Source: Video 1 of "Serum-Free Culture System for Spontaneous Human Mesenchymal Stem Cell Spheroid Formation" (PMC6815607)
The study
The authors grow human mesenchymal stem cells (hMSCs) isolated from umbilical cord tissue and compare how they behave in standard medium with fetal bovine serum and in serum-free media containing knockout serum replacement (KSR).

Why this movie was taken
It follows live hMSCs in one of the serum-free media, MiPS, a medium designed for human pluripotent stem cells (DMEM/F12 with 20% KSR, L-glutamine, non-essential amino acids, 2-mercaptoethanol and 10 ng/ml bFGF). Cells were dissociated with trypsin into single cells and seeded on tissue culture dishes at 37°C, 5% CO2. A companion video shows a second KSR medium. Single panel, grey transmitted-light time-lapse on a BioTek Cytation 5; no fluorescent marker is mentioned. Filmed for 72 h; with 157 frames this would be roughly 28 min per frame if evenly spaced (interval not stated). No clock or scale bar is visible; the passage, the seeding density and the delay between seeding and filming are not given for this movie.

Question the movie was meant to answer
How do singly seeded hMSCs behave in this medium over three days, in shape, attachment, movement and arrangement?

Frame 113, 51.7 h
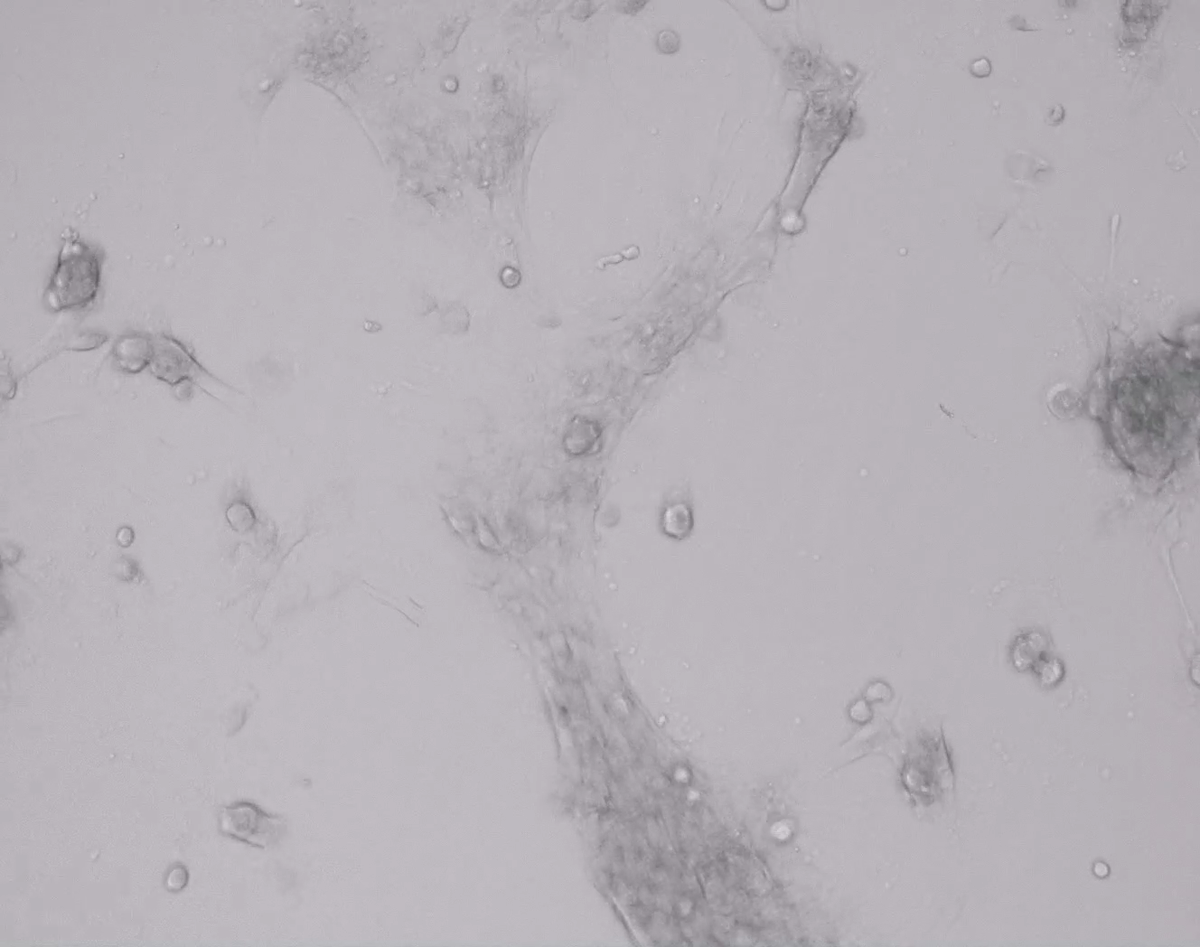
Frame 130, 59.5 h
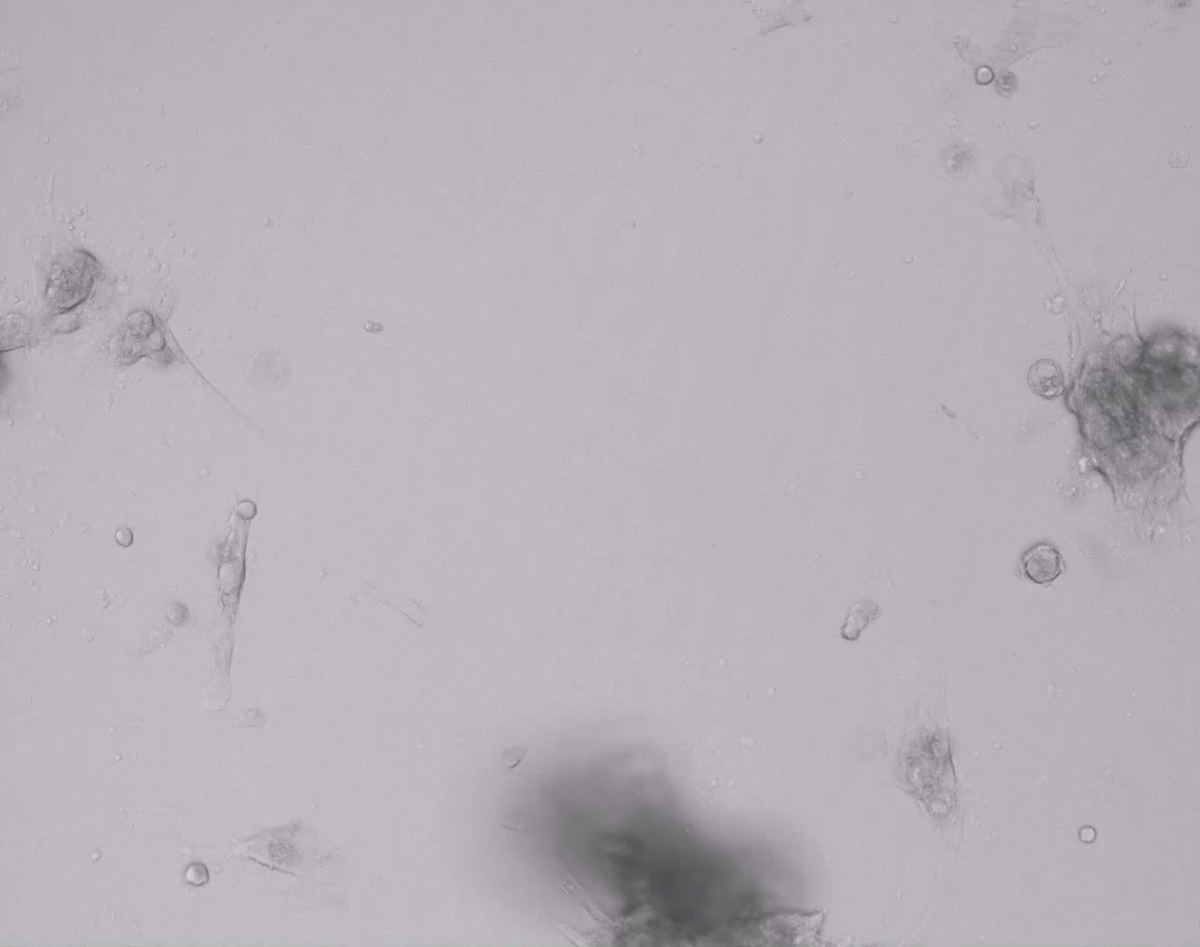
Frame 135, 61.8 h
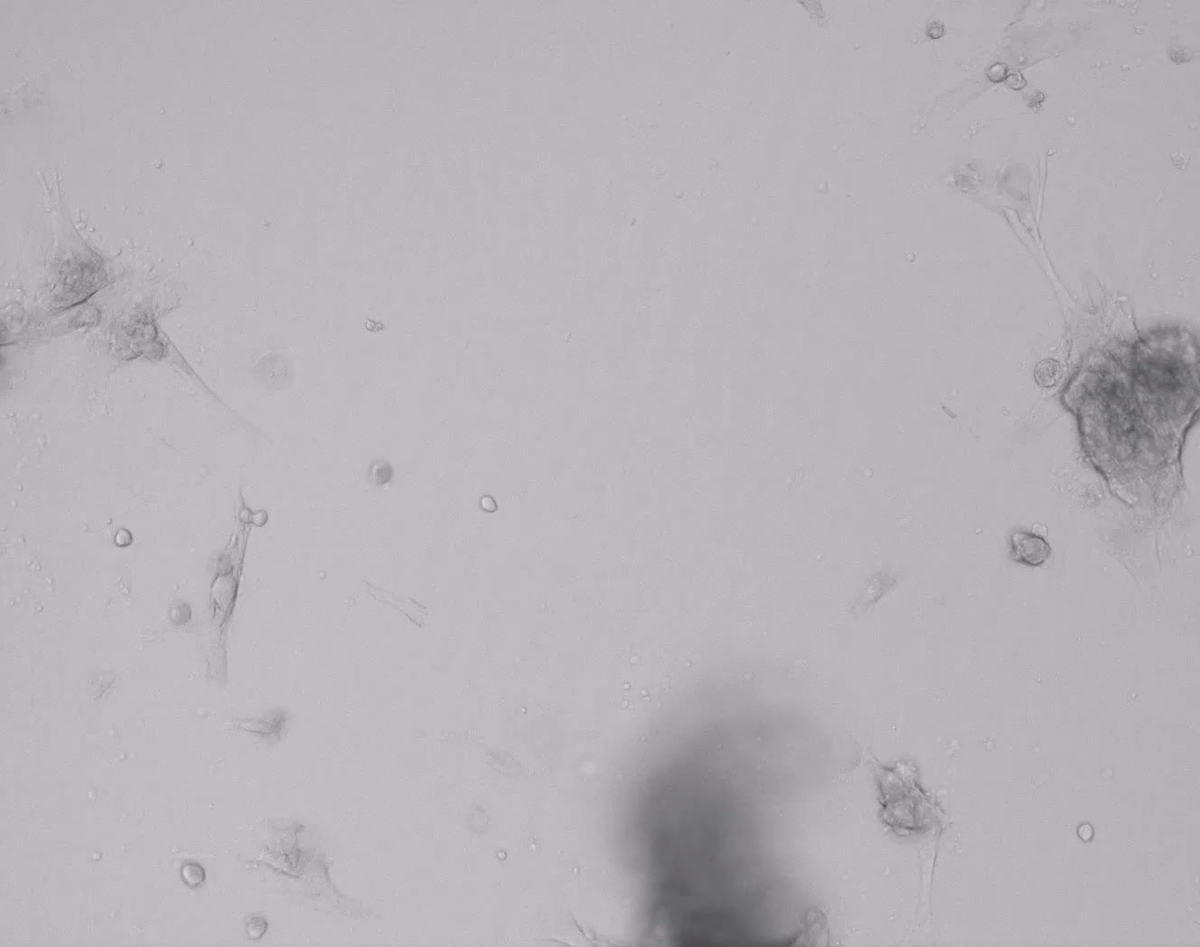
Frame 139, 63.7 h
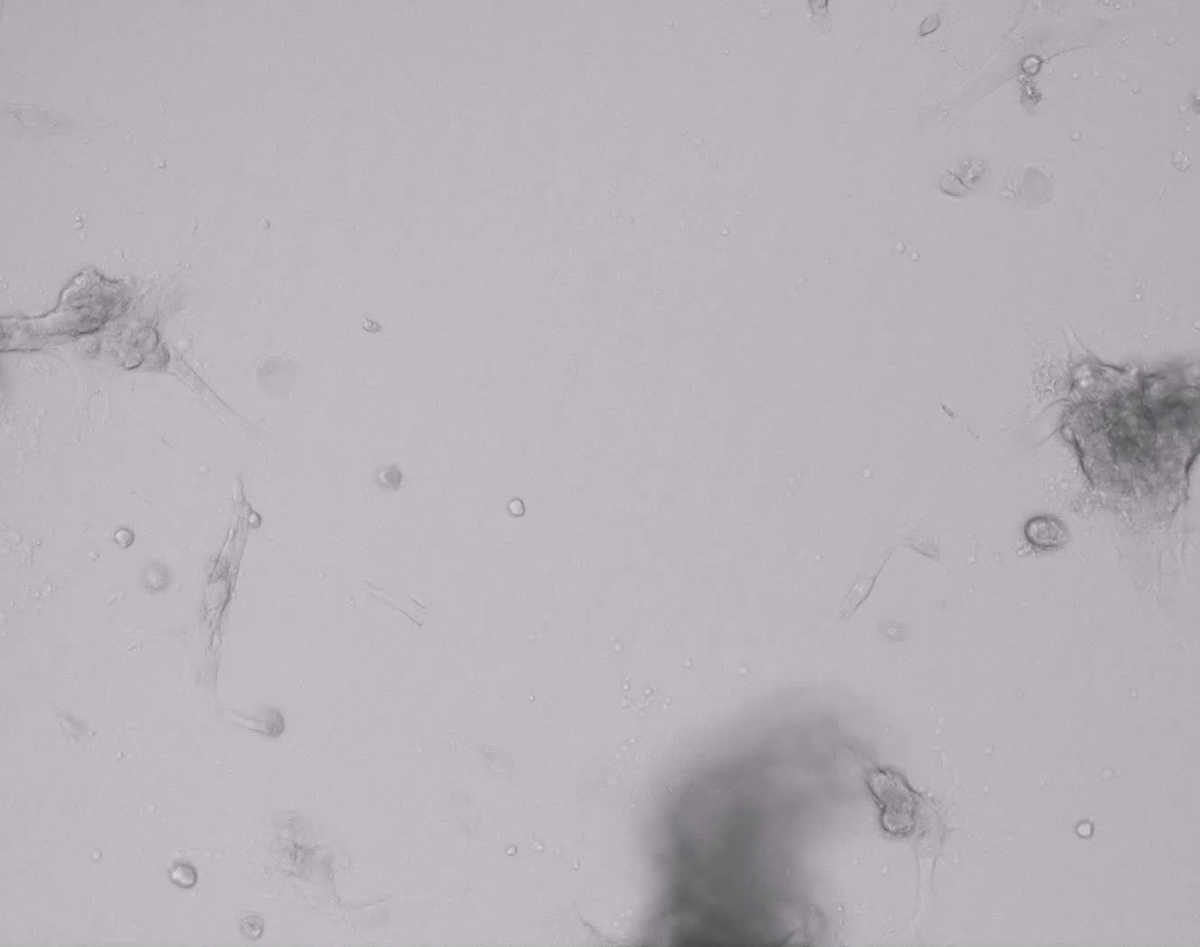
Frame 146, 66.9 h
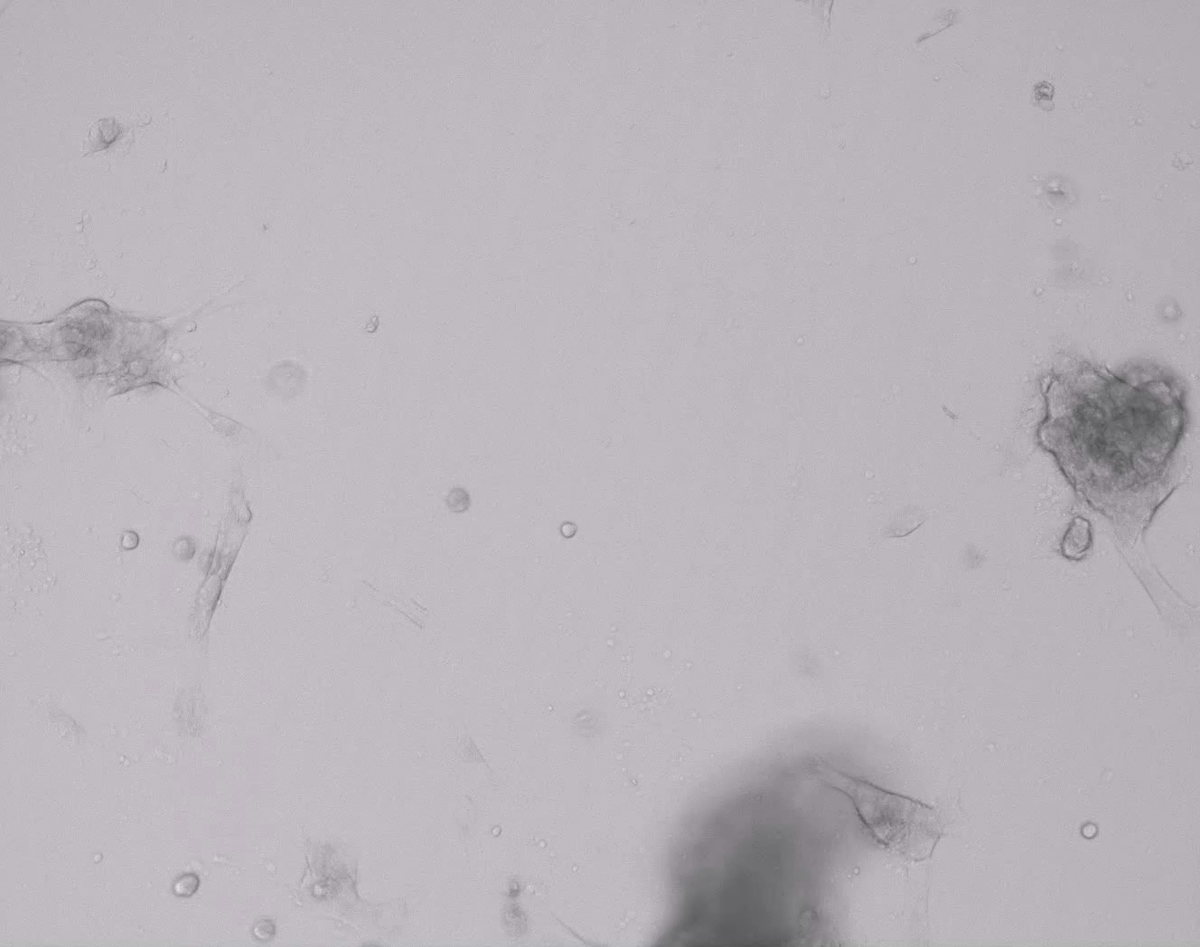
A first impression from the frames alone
Loss of one anchor comes about an hour before the whole network tears off. Seen: the upper strut recoils between 58.2 and 58.6 h, the cord holds until 59.1 h, and by 59.5 h the connected network is gone except for a mass tethered at the lower edge. Most unconnected groups stay put. Known: actomyosin-loaded sheets can peel when remaining adhesions are overloaded. Inference: load passed through the cell network and caused a delayed, cascade-like failure. The cord had loosened and thinned from about 48.9 h, so softer edges may mark a network close to failure rather than one that is safely anchored. This would make connectivity, rather than the adhesion of each cell, the thing that decides who stays on the dish.

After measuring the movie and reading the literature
Cell network shifts locally, then peels off abruptly
In one network, about an hour after a side strand swung, everything connected in view peeled off the dish within half an hour while 16 of 18 tracked objects outside it were found again nearby, but nothing shows that the first event caused the second.

The tests that would show cause (cutting the strut, force measurement, blocking contraction, seeing the whole well) cannot be run on these files. What follows is one collapse of one network.

In this serum-free medium umbilical-cord stem cells first sit as loose round cells, then join into sheets and cords. By day 2 a cord runs from the lower edge to a narrow neck, with an upper-left sheet and an upper-right strut ending in a clump. The first reader proposed that the strut let go and its load brought the network down an hour later.

The order is real. At frames 127-128 the strut and clump swing down and left; at 129-130 cord, neck and upper-left sheet vanish and a dark out-of-focus mass remains at the lower edge. Outside the network 16 of 18 objects are found again, displaced 2.5 px, which is ordinary; the same measurement flags a field-wide disturbance at 84-85. A similar jolt is therefore unlikely.

The cause is not shown. The strut stayed straight, reaching the top border further left; its hold is off-screen. Only the upper cord moved with it, by 9 px; sheet, neck and lower cord stayed at baseline. Adherent cells can carry altered stress without moving, so this weakens rather than excludes load transfer. A larger release at 97-98 was followed by nearly 15 h of survival. A nearby earlier event could be coincidence (0.11-0.28 at thresholds that include the strut).

Some evidence leans the other way. By eye, the retractions at 49-50 and 97-98 were also preceded by a smaller drawing-in, but in the part that then failed. A break at 83-84 preceded a bigger change at 84-85, but unconnected cells moved then too. Textured area rose just before collapse, partly because the strut swung into that box.

The warning sign is weak. Cord edges soften, but unconnected regions do too, and two width measures disagree on thinning.

The L-KSR movie has one abrupt retraction, at 63-64, without the one-hour precursor.

The simplest account is a sheet peeling toward its last hold; that contraction drives it is inferred. The source reports light attachment and aggregation, not this sequence. Smooth-muscle sheet tear-off, stem-cell nets retracting into spheroids and abrupt epithelial dewetting are published. This is a new case of a known kind.

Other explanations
Percentages are for contributing causes and may overlap.

1. Load shed by the strut overloaded the rest (first reader's cascade). About 20%. For: order and closeness; upper cord dragged 9 px; staged release is seen elsewhere by eye: the right sheet draws in at frame 49 before snapping at 50, the lower-left margin draws in at 97 before snapping at 98, and a local break at 83-84 precedes a larger rearrangement at 84-85. Against: sheet, neck and lower cord did not move after the strut event; strut still looked taut; in those other cases the early movement is in the part that then fails, and 84-85 also moved unconnected cells; the network survived 97-98 for 14.8 h. L-KSR 63-64 had no matching movement in the two preceding frames, only a changed lower hold between frames 54 and 57, at least 3 h earlier. Chance of another event within the preceding two transitions: 0.28, 0.11, 0.05, 0.03 at thresholds 8, 12, 16, 25, but the strut event counts only at the first two, and thresholds were set after seeing the data.

2. Common off-screen cause moving the strut's hold first and then pulling the rest away. About 30% as trigger. For: the strut's hold and the final tether are at or beyond the border. No test is possible.

3. Handling or flow. About 7% at 129-130. For: no log; a loose sheet could lift in flow too gentle to move single cells. Against: outside objects at baseline while 84-85 is flagged.

4. Splice, drift or focus artefact. Under 2%. Against: outside landmarks stay in place across 129-130. The whole-frame shift list was cut off at about frame 125, so it does not itself cover the event.

5. Softening or thinning as a warning of failure. About 10%. For: the cord softened most, and texture width fell. Against: unconnected regions soften too; run-length width does not fall.

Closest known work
Nearest: PMC10008632 (opened by passages). Contractile smooth muscle sheets open holes by brittle viscoelastic fracture, retract, and part of the aggregate tears off and rounds up; 10 uM blebbistatin nearly abolishes detachment. Same: tear-off of a connected, presumably contractile mass. Differs: smooth muscle, dense multilayers, measured mechanics; no strut-then-delay sequence in the passages read.

PMC7081039 (opened by passages): human adipose MSCs in TeSR-E8 spread into a net-like structure, gradually retract, form spheroids and detach. Same: MSC net to spheroid on ordinary plastic. Differs: retraction described as gradual.

PMC8514103 (opened by passages): RAS-transformed epithelial islands undergo abrupt 2D-to-3D dewetting blocked by ROCK or myosin inhibition. Differs: epithelium, patterned soft gel.

PMC6753015: not readable. PMC11285874: search hit only.

Left as new: one umbilical-cord MSC network in KSR medium that peels within one frame about an hour after a side strut swings. The link between the two is unproven.

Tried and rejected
Handling or stage jolt: outside-object tracking is at baseline at 127-128 and 129-130, yet flags 84-85. Matching-time changes in L-KSR: none near 59 h, but a shared run is undocumented, so this counts for little. Debris mark as fiducial: match scores too low, dropped. Creep before failure: none in tracking, though textured area and neck width rose within their earlier range. Softening as a specific warning: shared by unconnected regions. Thinning: two measures disagree. Chance proximity: 0.03-0.28 by threshold, not decisive. Staged release at 49-50 and 97-98 was judged by eye after the fact, not measured blind.

